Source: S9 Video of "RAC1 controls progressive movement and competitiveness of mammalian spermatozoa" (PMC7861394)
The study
The authors use computer-assisted sperm motility analysis (CASA) to ask whether the small GTPase RAC1 has a part in how mammalian sperm swim. They compare sperm from wild-type mice and mice carrying the t-haplotype, a variant region of chromosome 17, with and without RAC1 inhibitors.

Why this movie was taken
It is the treated sample of a pair; the other is an untreated t/+ control. Sperm from the cauda epididymis of a heterozygous (t/+) mouse were incubated for 30 min with 5 µM NSC23766, a RAC1 inhibitor, then filmed at 37°C in a 100 µm deep chamber with a 4x dark-field objective. Single panel; 90 frames at 60 Hz, 1.5 s in total; no scale bar. CASA software overlays head tracks, which are drawn already in the first frame: blue (looks cyan), progressive (straightness > 50% and average path velocity > 50 µm/s); green, motile but less progressive; red, immotile; yellow, late tracks (recording started after the first 10 frames), excluded from analysis. The few white/grey tracks and the blue rectangle are not explained.

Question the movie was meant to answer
How do t/+ sperm swim after this treatment, and what shapes are their paths?

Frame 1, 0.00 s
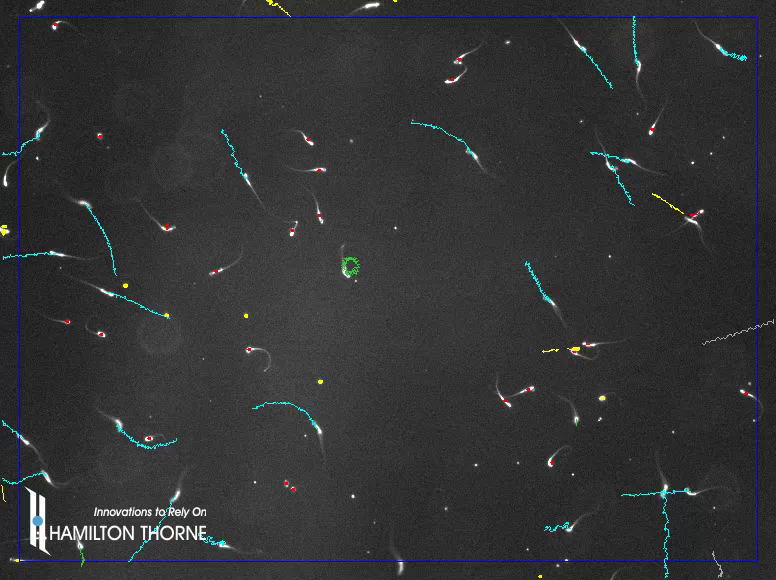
These are cauda epididymal mouse sperm, each with a compact head carrying the nucleus and a long flagellum. Dynein motors slide the axoneme's microtubules to bend the flagellum, powered by ATP from glycolysis and midpiece mitochondria. A balanced beat gives a nearly straight path on average. A lopsided beat turns the cell unless the cell also rolls about its long axis, which lets mouse sperm with an asymmetric beat swim straight on average (PMC4354980). In a t/+ male, roughly half the sperm should carry the t-haplotype; other work ties its transmission advantage to altered Rho-family signalling, including the RAC1 exchange factor TIAM2, which impairs motility while t-sperm are rescued (PMC6394906). NSC23766 blocks RAC1 activation by certain exchange factors, so the experiment asks whether RAC1 activity shapes this swimming.

The population is mixed after treatment. Twenty-one sperm are classed as progressive, and their precomputed tracks run ahead of the heads, with the flagella trailing behind, so they show paths still to be swum. Many are long and nearly straight; several arc, suggesting a beat bias that rolling does not cancel. Their fine zigzag probably records the head swinging with each beat. One mid-field sperm has a tight ring for a track, covering almost no net distance. More than twenty others are scored immotile, some with bent tails, although a few marked spots lack a visible tail and may be debris. Genotype is not visible here, and attributing any pattern to RAC1 requires the untreated control.

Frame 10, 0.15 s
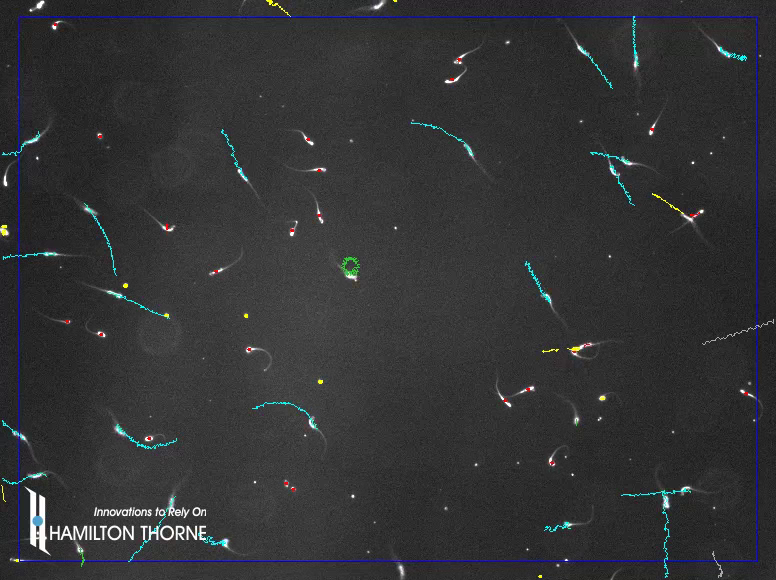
Each progressive sperm converts flagellar bending into a small advance. Over this interval most heads move only about one head length, all along the drawn paths, while head angle and flagellar curvature change noticeably. In the sperm on the left-centre straight path, the head and front of the tail go from kinked to nearly straight as it advances. That supports reading the zigzag as head swing: sideways forces rock the head with each bend, and the bends travelling down the tail supply net thrust.

The circling sperm is clearly active: it turns counterclockwise by roughly 35° around its small ring. Its beat produces thrust but is strongly asymmetric, perhaps from unequal dynein activity on opposite sides of the axoneme or a fixed tail bend.

Most sperm scored immotile hold both position and shape. One near the left side rocks and changes its bend without travelling, so "immotile" here does not always mean a silent flagellum; it may be weakly beating or stuck.

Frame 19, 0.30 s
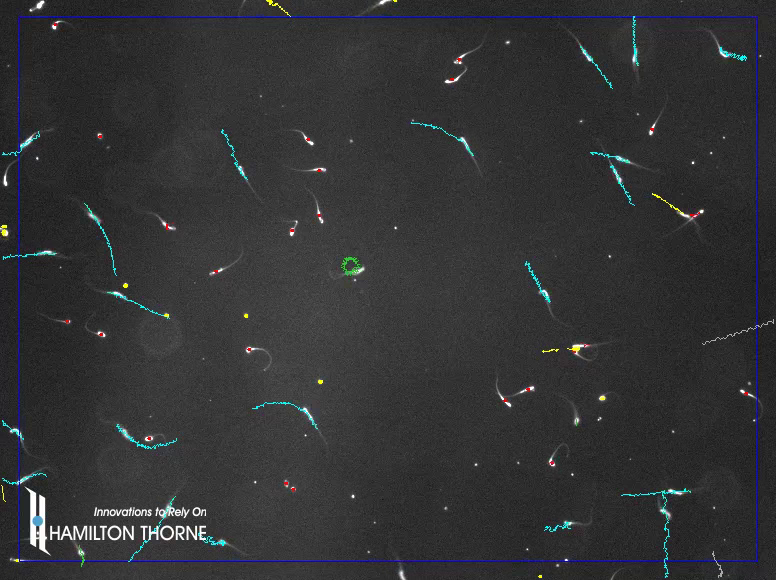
The progressive sperm keep turning repeated flagellar bends into small forward steps. In the left-centre sperm, the head and front of the tail start nearly straight, bow strongly to one side by about 0.27 s, then straighten by 0.30 s, while the head advances only slightly. This supports the head-swing reading. Bends probably form as dyneins on opposing sides of the axoneme take turns driving sliding.

Progress is uneven between cells: the two sperm on the perpendicular paths near the lower right cover roughly twice the distance of the left-centre sperm. Differences in beat or energy supply could explain this; genotype cannot be assigned.

The circling sperm turns counterclockwise by about another 60°, so its bias is sustained rather than a momentary steering bend.

The rocking "immotile" sperm bends and relaxes repeatedly in place, showing its motor still works. Probably its head is stuck or its beat is too weak for net thrust. Most of its neighbours stay rigid.

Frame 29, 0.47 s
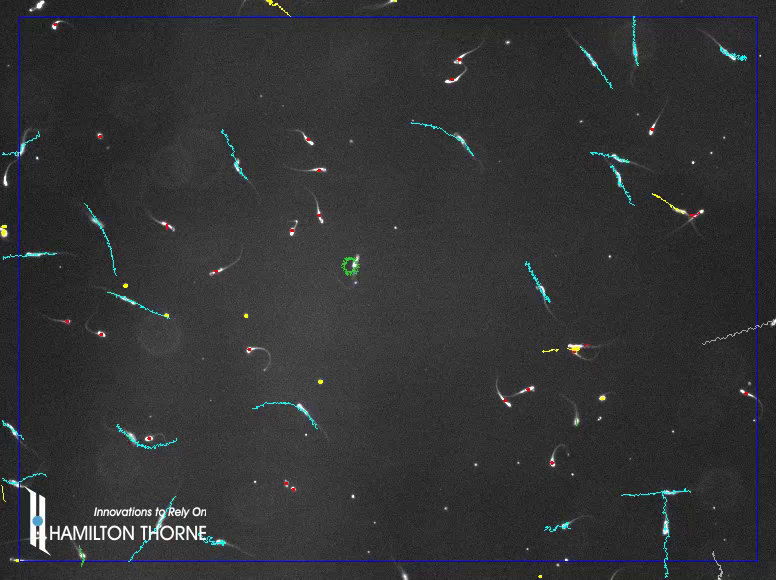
The progressive sperm keep a repeating beat that carries them forward. In the left-centre sperm, the head and front of the tail lie nearly straight until about 0.39 s, bow sharply at 0.42–0.44 s, and are straight again by 0.47 s. This bow faces the opposite way from the one at 0.27 s, so the two do not mark one full cycle. They may be alternating bends made by opposing dynein sets, or the same bend seen after the cell has rolled half a turn; in other recordings, free-swimming mouse sperm roll in step with the beat (PMC4354980).

The downward-swimming sperm near the lower right still covers about 1.4 times the distance of the left-centre one, whereas the sperm on the crossing path now falls behind both. The earlier twofold difference therefore partly reflected beat phase, but the downward swimmer's lead is probably real.

The circling sperm has turned about 155° counterclockwise since the start, so a full turn would take just over a second.

A new sperm enters at the right edge, at the end of an unexplained grey track, which is probably its future path. Most sperm scored immotile remain rigid. The swimmers show that the drug treatment has not abolished beating.

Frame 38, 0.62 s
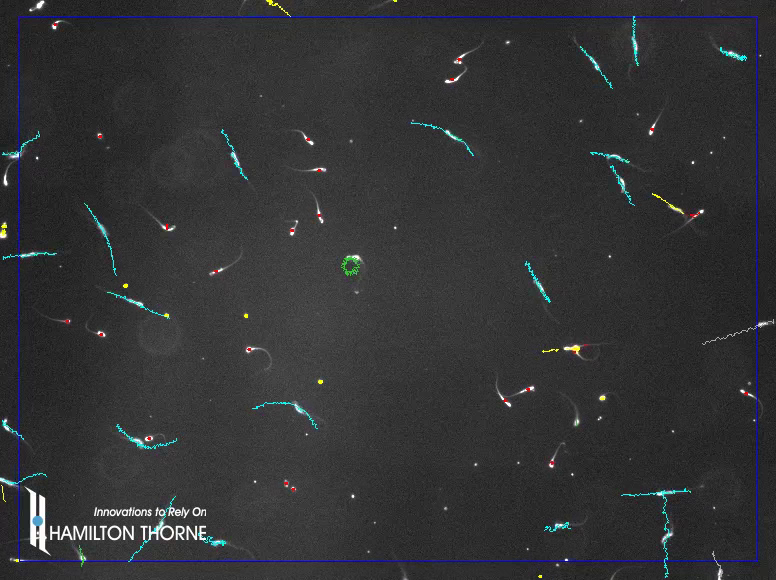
The progressive sperm keep beating and move forward by about another head length or two along their paths. One sperm on a nearly straight path near the left border bows sharply at 0.49–0.51 s and is almost straight again by 0.52 s, so a strong bend can come and go within a few hundredths of a second. The left-centre sperm, in contrast, shows no strong bow through this interval yet advances as far as before. Its bend plane may have rolled edge-on, hiding the bend, or the bending may be confined to the dim outer tail.

The circling sperm's head passes from the right side to the top of its ring, still counterclockwise, so its beat stays biased across several cycles.

The rocking "immotile" sperm swings its head until head and tail form a sharp V by 0.61–0.62 s. Its axoneme probably still generates force that never becomes sustained propulsion. A second sperm scored immotile, near the lower right, loosens its hooked tail, so weak activity is probably not unique to one cell.

The sperm from the right edge follows its grey track, and another appears at the start of the lower grey track, supporting the reading that these are future paths.

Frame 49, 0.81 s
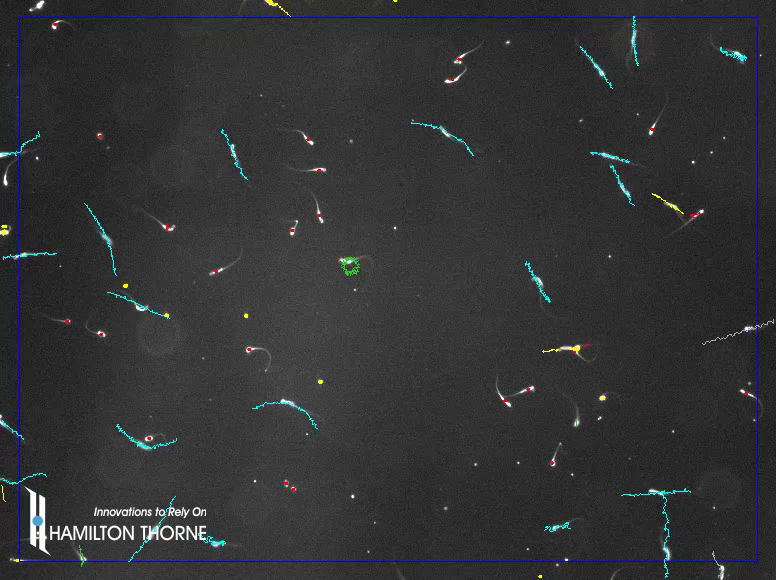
The progressive sperm keep adding each beat's small gain to a net advance, and the shape of the path reflects how any bias in the beat adds up. On the arcing path left of the lower centre, the sperm's heading swings from up-and-left to almost level as it rounds the arc, which fits a mild beat bias. The circler has a much stronger one: its head moves from the top to the upper left of its ring, roughly another 50°, for about 250° in 0.81 s. One progressive sperm at the lower left swims out of the field.

The left-centre sperm bows at 0.66 and 0.81 s, both times to the same side as at 0.27 s. Two like bends 0.15 s apart suggest 6–7 beats per second in this cell.

The rocking "immotile" sperm swings out of its V by 0.69 s and returns by 0.81 s without travelling. This rhythmic beating favours a stuck head over a failing motor. The lower-right one also hooks its tail at 0.78 s, then straightens.

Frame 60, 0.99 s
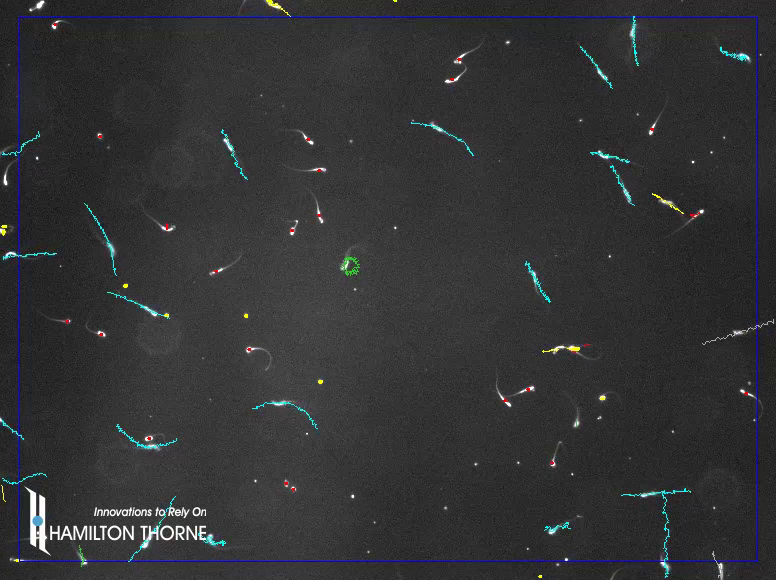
The progressive sperm keep up rhythmic beats that fix both pace and steering. The left-centre sperm bows at 0.81 s, straightens by 0.84 s and bows again to the same side at about 0.93 s. That 0.12 s spacing, against 0.15 s earlier, suggests 7–8 beats per second, with a somewhat variable rhythm.

The sperm on the lower arc left of centre passes its crest and turns counterclockwise, as does the one on the arc below and to its left. The sperm on the gently curved path in the upper left turns clockwise. Opposite senses do not require opposite motor defects: in other recordings, non-rolling mouse sperm circle one way with the right cheek of the head facing the observer and the other way with the left (PMC4354980). Head orientation cannot be seen here.

The circler turns about 40° further counterclockwise, making roughly 290° over the first second. The rocking "immotile" sperm straightens by about 0.88 s and is hooked again at 0.99 s, still in place, while most other sperm scored immotile stay rigid.

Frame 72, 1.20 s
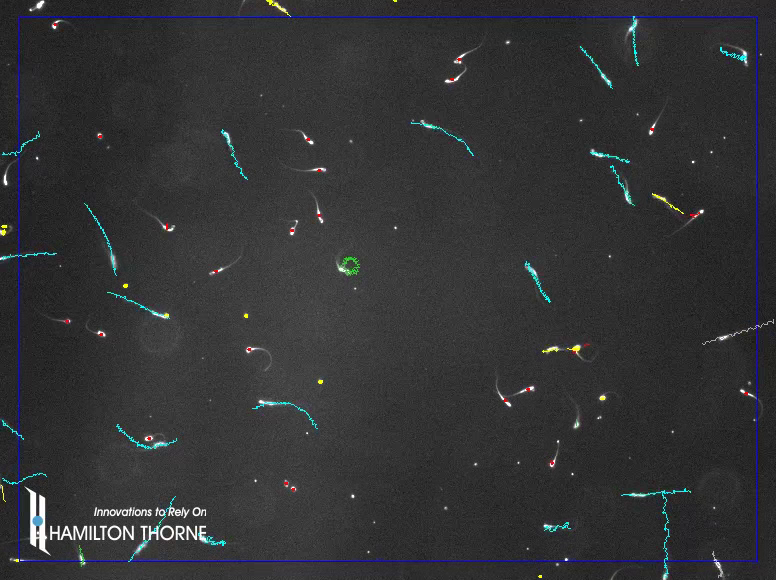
The progressive sperm are still driven by repeating flagellar bends and are nearing the ends of their drawn paths, with no sign of fading. The left-centre sperm bows at 1.03 s and is nearly straight by 1.06 s, but this bow faces the opposite way from the one at 0.93 s, so it does not show a faster beat. As at 0.44 s, the switch of side could be a reverse bend or a half-roll of the cell. The sperm at the left border swims out of the field, and the downward swimmer near the lower right reaches the bottom edge.

The rocking "immotile" sperm opens its hook by about 1.06–1.13 s and is hooked again by 1.16–1.20 s. With the hooks near 0.61, 0.81 and 0.99 s, this gives a rhythm of about 5 per second, and no hooks fall between them. Such repetition supports an oscillating, powered axoneme with the head held.

The circler continues counterclockwise to the lower left of its ring, close to where it began, so its bias persists through almost a full turn. The sperm on the lower arcs also keep turning counterclockwise, one passing close to a sperm scored immotile without stopping.

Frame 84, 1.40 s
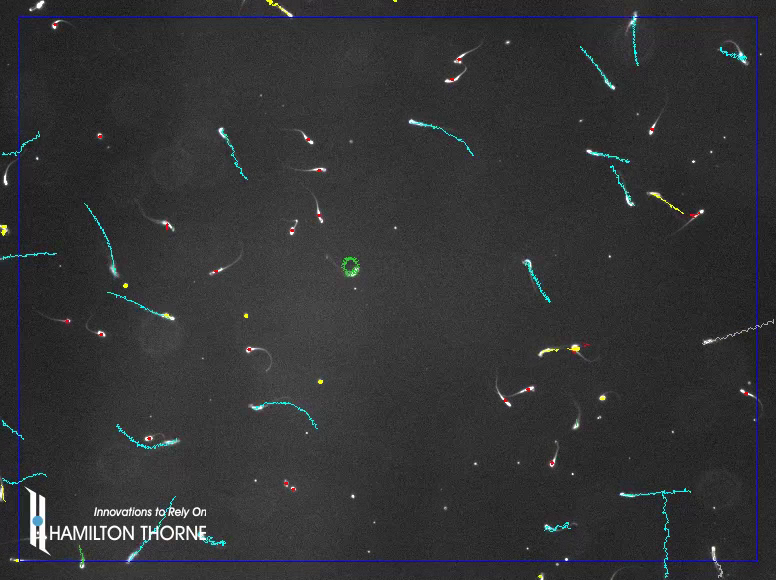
The progressive sperm reach the ends of their drawn paths still beating, so the paths now show how each beat steered its cell. The lower-arc sperm left of centre tips from nearly level to slightly downward, and the one on the arc below it clears the sperm scored immotile and heads slightly upward. Both keep turning counterclockwise, which fits a mild, steady beat bias. Most other swimmers hold straight or gently curved courses, so sideways effects largely cancel from beat to beat, either because the beat is nearly symmetric or because the cell rolls. Near the upper right corner, a sperm with a short, ragged track bends strongly but gains little ground, so progressive cells also vary in how well beating becomes travel.

The circler moves counterclockwise from the lower left to the bottom of its ring, still strongly biased, and has now passed one full turn.

The rocking "immotile" sperm straightens by 1.26 s, hooks again by about 1.33–1.37 s and opens by 1.40 s. That hook follows the last by about 0.17 s, slightly sooner than before, so its rhythm is about 5–6 per second and not strictly regular.

Whether RAC1 inhibition produced this mix of paths still depends on the untreated control.

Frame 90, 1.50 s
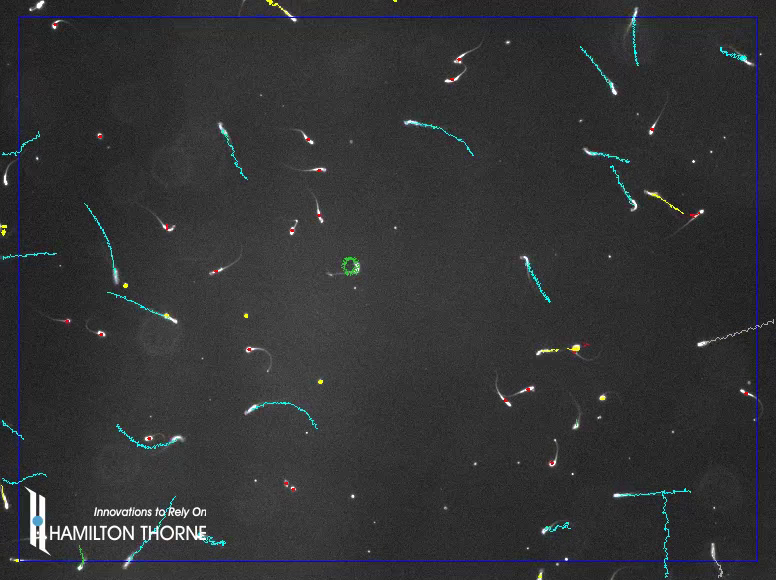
The progressive sperm still in view finish the recording beating. The lower-arc sperm left of centre tilts its head down along its course at 1.42 s, swings level by 1.45 s and tilts down again at 1.50 s, about 12 cycles per second if that is one cycle, faster than the left-centre sperm. The left-centre sperm bows at 1.43–1.45 s and straightens by 1.48 s, a quick recovery consistent with switching between opposing dynein sets, or with the bend plane rolling out of view.

The rocking "immotile" sperm bends the opposite way at 1.40–1.42 s, flattens and is hooked again by 1.48–1.50 s, about 0.15 s after its previous hook. It therefore ends at the same pace of roughly 5–7 cycles per second without leaving its place, which fits a powered axoneme with a held head.

The circler moves counterclockwise from the bottom to the right side of its ring, where it was about 1.2 s ago, so one turn takes about 1.2 s. Overall, the treated sample keeps active motors with mostly straight or gently arcing paths and one tight circle; the drug's contribution needs the untreated control.

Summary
Each sperm swims by dynein-driven sliding of axonemal microtubules, which bends the flagellum. Repeated bends provide thrust and swing the head, and asymmetry in the beat steers the path unless the cell rolls. Twenty-one sperm were scored progressive at the start. Several left the field; those staying in view kept beating to 1.50 s, advancing little per beat along straight or gently arcing paths. Heads bowed and recovered within a few hundredths of a second. Beat rhythm differed between cells: about 7 per second in the left-centre sperm, whose bows appeared on both sides of its path, and about 4 per second in the downward swimmer near the lower right, which swung its head most widely and travelled fastest of the sperm compared. The clockwise-arcing sperm in the upper left swung its head about 24 times per second, close to the limit the frame rate can resolve. A slow beat was thus not a weak one. One mid-field sperm turned counterclockwise throughout, once in about 1.2 s, showing strong, sustained bias. Many sperm scored immotile stayed rigid, but one near the left side rocked 5–6 times per second without travelling, so its axoneme was probably powered while its head was held. Genotype of individual cells and the energy source were not visible.

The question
The movie answers the descriptive question largely, and the causal one only by a weak comparison. After treatment, most motile t/+ sperm swim progressively. Their paths are mostly straight or mildly curved, with a few clear arcs, a few short ragged tracks and one tight circle. The tracks at 0.00 s show these shapes, and heads following them at 0.30, 0.81, 1.20 and 1.50 s confirm them. A substantial group stays in place throughout. In the paired untreated t/+ movie, about 8 sperm are marked progressive and 9 motile but less progressive, several with short or hooked tracks, against 21 and 3 here; progressive tracks are about equally long in both. The treated field thus has a larger progressive share among motile cells, in the direction expected if RAC1 inhibition improved progression. One field of each cannot show that the drug caused it: cell density differs, and replicate fields, animals and CASA values are needed. Without a scale bar, I cannot give speeds from the images.

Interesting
1. Some sperm scored immotile have active flagella, most clearly the rocker. Heads stuck to glass could lower the apparent motile fraction; mouse sperm do tether to surfaces in other recordings (PMC4354980). Activity is clear; attachment is probable. High-speed, high-magnification filming on non-adhesive surfaces, with viability staining, would test this.

2. The circler and three obvious arcing sperm turn counterclockwise, while one in the upper left turns clockwise. Elsewhere, non-rolling mouse sperm circle counterclockwise with the head's right cheek facing the observer and clockwise with the left (PMC4354980), so these cells may roll too rarely to straighten their paths. Confidence is low with so few cells. Scoring rolling, turn direction and head orientation in many sperm, at different chamber depths, would test whether the drug changes rolling or beat asymmetry.

3. Two swimmers that overlap stationary sperm at the start, in the upper right and right of centre, swim clear by 1.50 s on late tracks. The one right of centre carries an immotile mark at first. Contact may not trap them, or they may simply pass at another depth. Their departure is fairly certain; physical contact is not. Three-dimensional tracking would separate these, and retracking them would show whether overlap and the exclusion of late tracks bias motility counts.

